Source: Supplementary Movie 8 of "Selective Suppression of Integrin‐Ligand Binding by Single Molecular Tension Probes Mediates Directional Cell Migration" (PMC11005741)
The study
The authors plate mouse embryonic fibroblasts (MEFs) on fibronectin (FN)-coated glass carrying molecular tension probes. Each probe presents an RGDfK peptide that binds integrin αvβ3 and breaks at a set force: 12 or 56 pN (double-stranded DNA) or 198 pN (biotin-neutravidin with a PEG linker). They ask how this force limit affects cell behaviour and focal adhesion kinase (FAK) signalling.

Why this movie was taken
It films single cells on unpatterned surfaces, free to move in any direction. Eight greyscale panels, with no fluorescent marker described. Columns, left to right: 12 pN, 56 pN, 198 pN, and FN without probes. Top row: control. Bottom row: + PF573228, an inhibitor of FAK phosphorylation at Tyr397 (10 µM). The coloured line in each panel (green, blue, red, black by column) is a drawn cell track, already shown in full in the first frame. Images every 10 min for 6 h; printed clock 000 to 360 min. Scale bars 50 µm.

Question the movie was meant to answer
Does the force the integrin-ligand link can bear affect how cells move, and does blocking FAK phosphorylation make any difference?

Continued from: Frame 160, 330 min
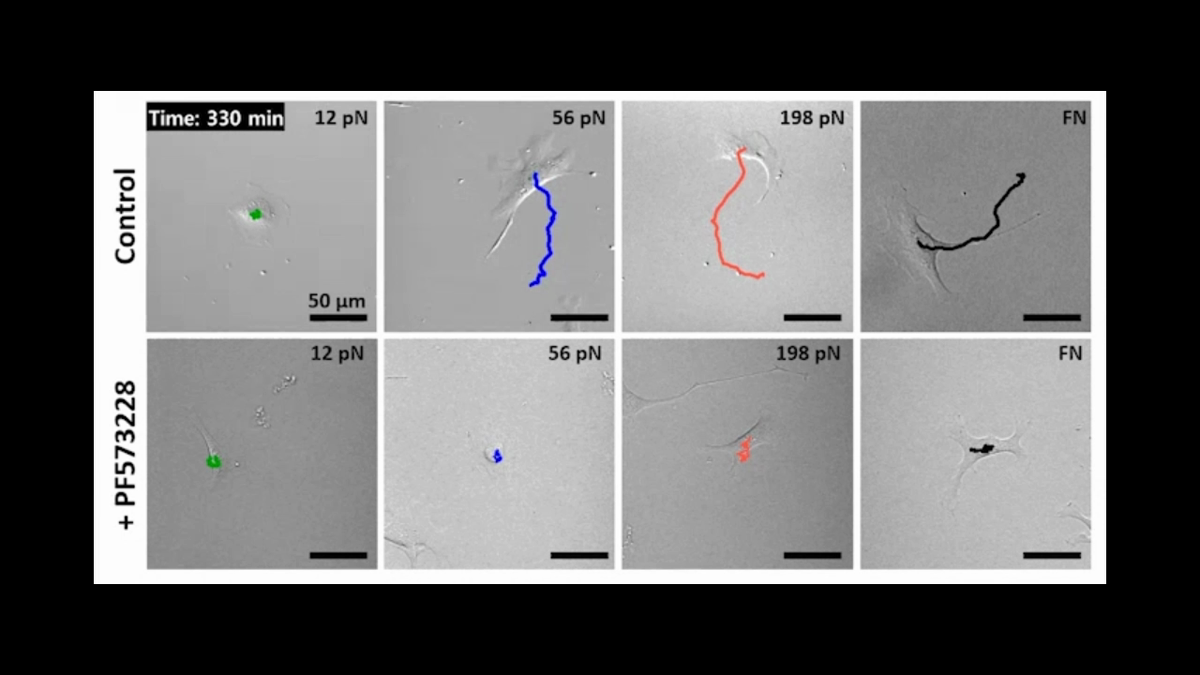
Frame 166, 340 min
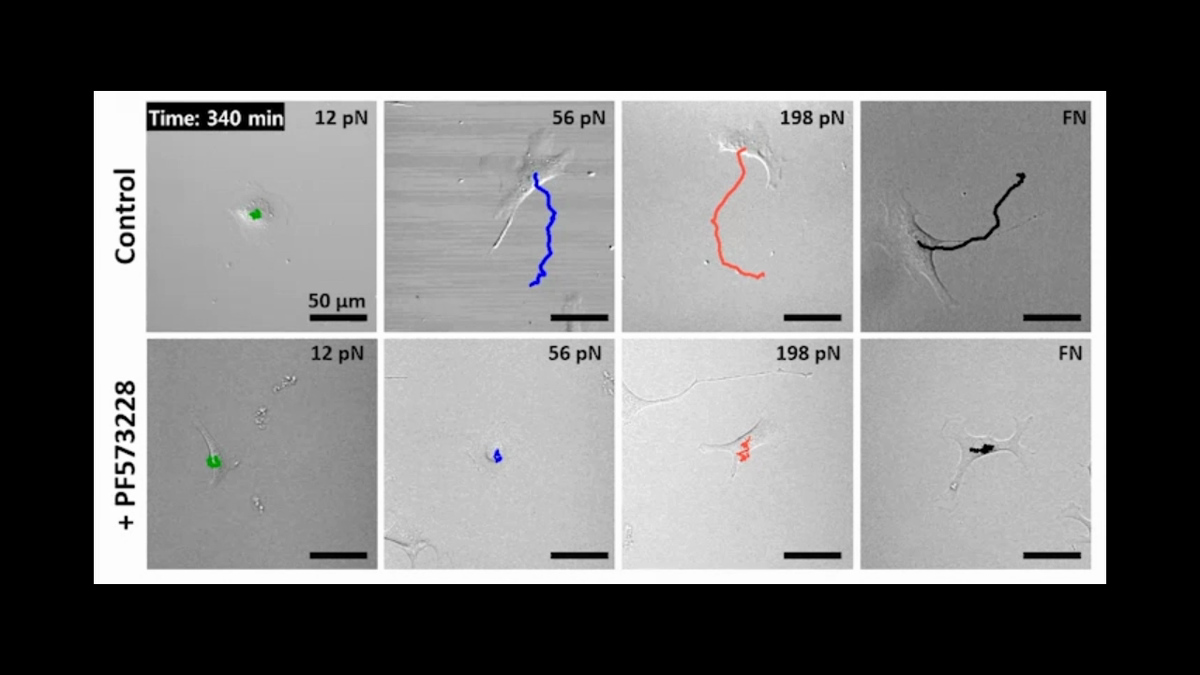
The untreated fibroblasts on stronger links keep shortening their rear attachments while their fronts hold. The 198 pN cell loses its smooth crescent: the curved tail draws in by roughly 15 µm and becomes a shorter, straighter point. Contraction probably freed that tip. The 56 pN cell thins the end of its remaining thick arm by about 10 µm, leaving a fine thread, so both its rear anchors are now drained of cytoplasm though its body has barely moved. The bead on the other arm creeps in by only 2 to 3 µm. The FN cell lengthens and thickens the pointed corner beside its fan, perhaps as cytoplasm is pulled toward held adhesions, while its old tail persists as a faint remnant.

With FAK inhibited, the FN cell keeps all its arms: a dark, granular particle sits on the longest one, but the arm continues beyond it. Its taut concave edges suggest that contraction persists without FAK activity but pulls against every arm at once, with no single front to follow. The 198 pN cell's arms look clearer mainly because its panel brightened. The untreated 12 pN cell stays spread and in place.

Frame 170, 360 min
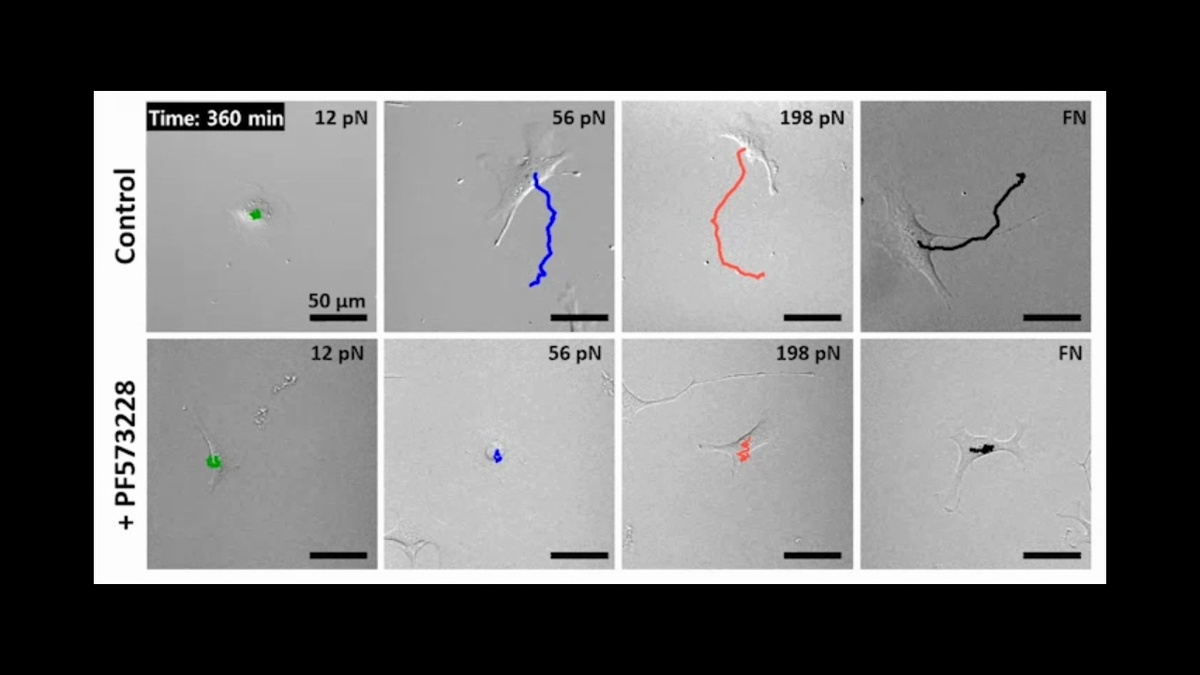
The untreated cells end the movie still hauling on their rears. The 56 pN cell's bead is drawn in by about 12 µm on its thread, so that tip has finally let go, while its arc holds position. The FN cell keeps its place with its tail still present, and the 198 pN cell's tail narrows and lengthens slightly.

The inhibited FN fibroblast keeps its long lower arm and cornered, concave outline around a stationary body. The inhibited 12 pN cell shows a fine process at the end of its arm, much as at 320 min, so contrast may account for its coming and going. The untracked 198 pN neighbour loses a side branch and smooths out. Without FAK activity, protrusion and contraction persist but probably stay balanced between competing sites, and no front lasts long enough to draw the body along.

By the end, untreated cells on 56 pN, 198 pN and FN have travelled. The 12 pN cell has spread to about 50 µm without travelling, and all tracked inhibited cells have stayed near their starts. In these cells, neither spreading nor a strong link was enough for travel: FAK signalling probably has to turn grip into polarity and turnover. One tracked cell per condition cannot settle this, and inhibitor off-target effects remain possible.

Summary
Fibroblasts move by gripping with integrins, protruding a front and contracting to free the rear. At 0 min the untreated 12 pN cell was round, while those on 56 pN, 198 pN and FN were spread. The 56 pN cell set a wide lamella ahead of a taut rear arc by 110 to 130 min and moved fairly steadily, with pauses; its body had covered about 50 µm by 180 min. The 198 pN cell repeatedly formed competing fronts and hauled in or tore old arms (110, 160, 270 min), so it advanced in bursts. The FN cell spread in place until about 110 min, then travelled: its nucleus moved about 30 µm between 110 and 180 min and another 80 µm or so by 310 min. Each ended roughly 100 to 115 µm from its start. The 12 pN cell flattened late, from about 130 to 250 min, into a thin lamella about 50 µm across, and kept it to the end without leaving its place. With FAK inhibited, tracked cells spread or grew arms around nearly stationary bodies; the 56 pN cell spread, then rounded up from about 140 min and stayed compact.

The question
The movie answers this partly. Comparing 0 with 360 min, the untreated cells on 56 pN, 198 pN and FN travel, while the 12 pN cell does not: its whole track spans only about 14 µm, no more than the 15 to 24 µm of the inhibited cells. This fits a force requirement between 12 and 56 pN; 56 and 198 pN cannot be ranked. What the 12 pN cell lacks is a lasting front rather than the ability to spread. With PF573228, the tracked cells stay near their starting points even on 198 pN and FN, so a strong link alone did not produce travel. On 12 pN the inhibitor made no visible difference to net movement. FAK is not imaged here, but the study's FRET movie shows more phosphorylated FAK on 56 and 198 pN than on 12 pN. Its gel movie repeats the pattern: the softest-gel cell and the inhibited cells make little net movement. Its stripe movie tempers it, because a 12 pN cell there appears to drift about 30 µm in 6 h. There is one tracked cell per condition, and off-target effects are possible. Replicate tracks are needed.

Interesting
First, the untracked neighbour on inhibited 198 pN pushes its tip in one direction by roughly 80 µm between 110 and 360 min, while its broad body, in view at 60 to 100 min, slips back out of the field. Persistent protrusion may therefore survive FAK inhibition, with body translocation the weaker step. The extension is clear, but the body is mostly out of view. Wider fields and FAK-null cells would test this.

Second, moving cells leave beads at the ends of drained arms. On 198 pN two are dragged about 20 µm (110 to 160 min) before being abandoned; on FN one stays fixed where an arm was pinned (220 to 360 min), and 56 pN arms also bead. Tearing is therefore not special to the strongest link, and the study's rupture movie shows 198 pN probes being lost under cell ends too. The beads resemble retraction fibres and migrasomes, which other work places at fibre tips held by integrins (PMC11473597). I am confident of the beads, less of their identity. Tetraspanin and integrin labels, counted with and without inhibitor, would test it.

Third, the 56 pN cell moves at right angles to its long axis behind a taut arc that advances about 60 µm (110 to 260 min). Contractile actin strung between two anchors may set the direction. The geometry is clear, the mechanism a guess. Live actin and myosin imaging, with laser cutting of the arc or one arm, would test it.

